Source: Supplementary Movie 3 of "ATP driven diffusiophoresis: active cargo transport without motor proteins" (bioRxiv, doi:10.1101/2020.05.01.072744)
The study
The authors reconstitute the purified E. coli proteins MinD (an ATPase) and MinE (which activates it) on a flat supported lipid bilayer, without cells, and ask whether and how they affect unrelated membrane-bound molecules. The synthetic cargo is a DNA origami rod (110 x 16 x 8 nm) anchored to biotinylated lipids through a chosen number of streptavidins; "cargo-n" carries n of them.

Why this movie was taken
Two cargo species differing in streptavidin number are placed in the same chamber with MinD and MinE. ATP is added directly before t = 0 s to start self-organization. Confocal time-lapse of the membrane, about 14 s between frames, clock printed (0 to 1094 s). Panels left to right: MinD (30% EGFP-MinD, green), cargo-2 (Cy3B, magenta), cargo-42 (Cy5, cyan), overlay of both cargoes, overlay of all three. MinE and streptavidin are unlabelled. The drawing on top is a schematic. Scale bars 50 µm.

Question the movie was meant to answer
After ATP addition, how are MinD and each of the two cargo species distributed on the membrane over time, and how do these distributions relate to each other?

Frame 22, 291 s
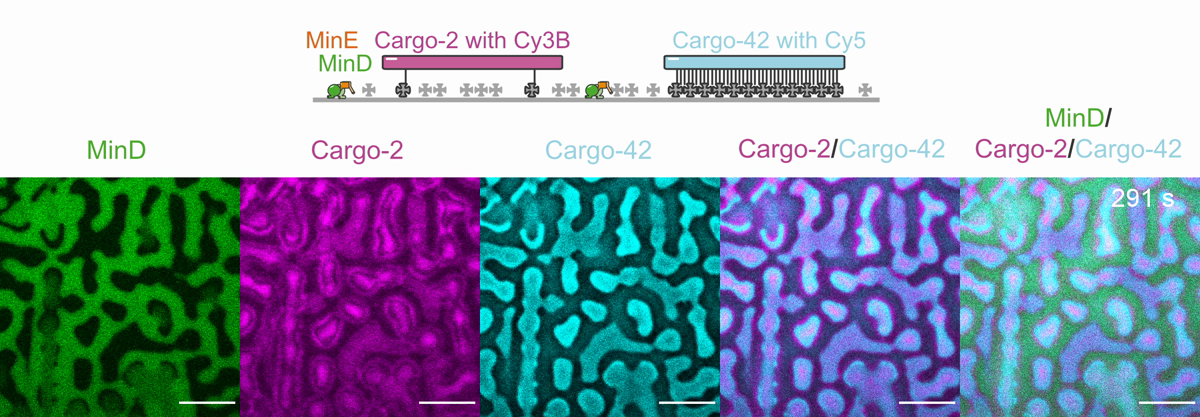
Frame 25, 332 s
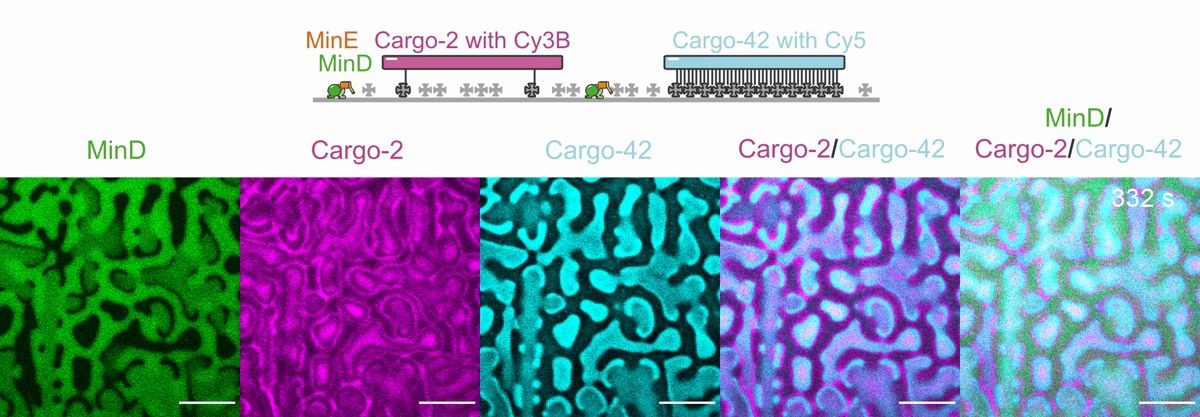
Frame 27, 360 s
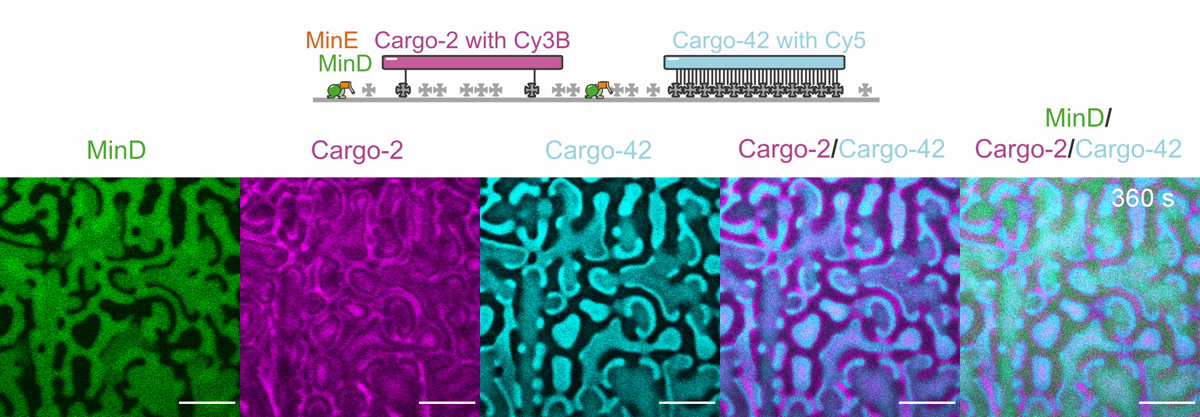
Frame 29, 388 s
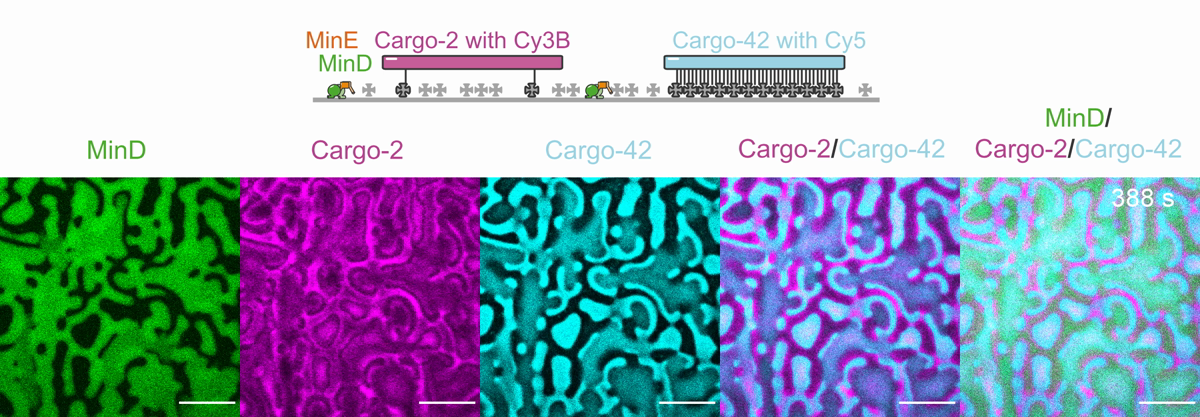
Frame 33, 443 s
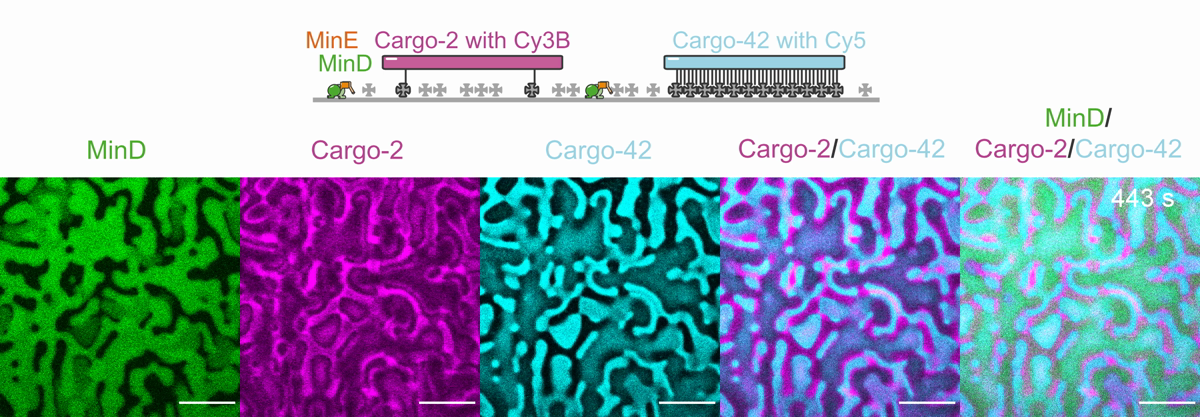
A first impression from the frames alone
Cargo-2 builds up in narrow MinD strips before MinD is lost from them. Seen: in three strips flanked by cargo-42 lines, cargo-2 rises while MinD is still bound (for example about twofold by 360 s in the curved band). MinD then disappears (388 s, about 457 s, 498–526 s), and cargo-42 enters only afterwards. Cargo-2 accumulation thus precedes the MinD collapse. Inference: cargo-42 lines squeeze cargo-2 into the strip. More speculatively, the crowded cargo-2 lowers MinD rebinding and helps trigger the loss, making a passive cargo a cause as well as a readout. MinE from both borders could remove the strip without any cargo role.

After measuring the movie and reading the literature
Light cargo crowds MinD strips before they vanish
With two DNA-rod cargoes on one membrane, the weakly anchored one builds up in thin MinD strips before the MinD leaves (95 of 122 loss events); strips can also vanish while losing that cargo when it is alone (12 of 15 comparable events), so the build-up is not required, but whether it helps is untested.

Two things come first. Whether cargo-2 causes MinD loss cannot be tested in these movies, because no mixture varies cargo-2 and MinE is unlabelled. And the nearest control came out partly against a pure bystander.

What is seen: after ATP, MinD-free slits open and approach each other, leaving thin MinD strips. In all three strips named by the first reader, lightly anchored cargo-2 brightens while MinD is still bound, MinD then collapses, and heavily anchored cargo-42 enters last. In the curved band cargo-2 goes from 0.60 to 1.66 of the panel mean while MinD sags to 0.64, then drops to 0.15 in one frame. Across this one field, 95 of 122 loss clusters show a rise above 1.2-fold and 7 a fall. Cargo-2 leads by threshold in 57 of 75 scoreable clusters, so the order is common rather than universal.

The squeezing is well supported. Cargo-2 times strip width falls by about a quarter while width halves. The paper already shows the settled version: cargo-42 in MinD-free regions, framed by cargo-2 (Fig. 4; dye swap Fig. S7). Fig. S6 shows this movie but the text read does not describe strip collapse.

On cause, build-up is not required. With cargo-2 alone, 61 of 71 loss clusters lose cargo first. Most of these border broad holes; among the 15 with narrow borders like the mixture's, 12 fall, though only slightly (median 0.96). MinE-driven loss in Movie 2 also begins from depleted cargo. Nor is build-up sufficient: at equal width and high cargo-2, loss falls from 39% in frames 29-40 to 3% in frames 56-77. Cargo-2 adds nothing to prediction beyond width, narrowing, MinD and cargo-42 (AUC 0.894 versus 0.893).

Three results point the other way. At matched width and time, strips with more cargo-2 are lost more often (+0.11 [0.06,0.16] at 5.5-7 um), though with narrow borders this remains only in the thinnest strips, and marginally (+0.18 [0.00,0.35]). The regression coefficient stays positive. And comparable strips are lost about twice as often in the mixture as with cargo-2 alone (0.32 versus 0.16, intervals apart). Cargo-42, chamber history or dose could explain that as well as cargo-2.

Commitment: compressed bystander about 65%, a contributing role for cargo-2 about 15%, the remainder mainly cargo-42 or MinD decline. What remains new is the order of events and the reversed cargo sign, in one mixed field: a dynamic corollary of the published sorting, with cause open.

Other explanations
(a) Crowded cargo-2 helps trigger MinD loss (reader's speculation), about 15%. For: precedence (57 of 75), association at matched width, about twofold higher loss in the mixture for comparable strips. Against: not required (12 of 15 fall), not sufficient late, no added prediction, association absent at 5.5-7 um with narrow borders. The twofold excess could as well come from cargo-42, chamber history or cargo dose.
(b) Cargo-42 or the two-cargo mixture destabilises thin strips, cargo-2 being incidental, about 12%. For: neighbouring cargo-42 predicts loss (AUC 0.70, coefficient 0.35-1.09). Against: with cargo-42 alone thin strips are very stable (0.010 at 4-5.5 um), though that pattern matured earlier.
(c) Cargo-2 enters because MinD is already declining (it prefers intermediate MinD), about 8% as the main cause. For: MinD sags during the rise. Against: cargo-2 rises from 0.84 to 1.01 while MinD is 0.91-0.88, and the same sag with cargo-2 alone gives depletion.
(d) Unresolved rims merging: contributes below about 4 um, but the rise starts at 10-12 um. Crosstalk: the dye-swapped mixture shows the same cargo-2 rims in the settled pattern (Fig. S7). Drift none.

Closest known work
Nearest: the source preprint 10.1101/2020.05.01.072744 (opened in passages). Same: cargo-2 lies between cargo-42 and MinD. New here: the order of events in strip collapse, and the sign difference from cargo-2 alone at loss.
PMC6158289 (opened): MinDE patterns unrelated membrane proteins; MinD intensity, wavelength and velocity unaffected by mCh-MTS constructs. Supports passive cargo; no strip collapse in passages read.
PMC8155659 (opened): cargo gathers between MinD patches; no size sorting in passages read.
PMC9262947 (abstract opening only): Min waves pattern FtsA-FtsZ.
PMC6486496 (Shih 2019): not in the open collection, unchecked. Journal version of the source not found.

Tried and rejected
Rejected after the recheck: my earlier claim that loss rate against width is the same with cargo-2 alone. It depended on pooling frames and on broad MinD-free holes, which border 56 of 71 cargo-2-alone clusters.
The reader's refutation test 1 (no cargo-2 difference at equal width) did not refute: a difference exists. Test 2 (same threshold and timing without rods) could not be run fairly: the no-origami chamber has only 9 clusters.
Movie 2 cargo-42 curve discarded as unreliable (168 px). One script failed on panel borders and was corrected.
Limits: one mixed field; strip pixels correlated (block bootstrap used); dose differs (0.1 nM alone, 50 pM mixed); compressed, display-scaled video.

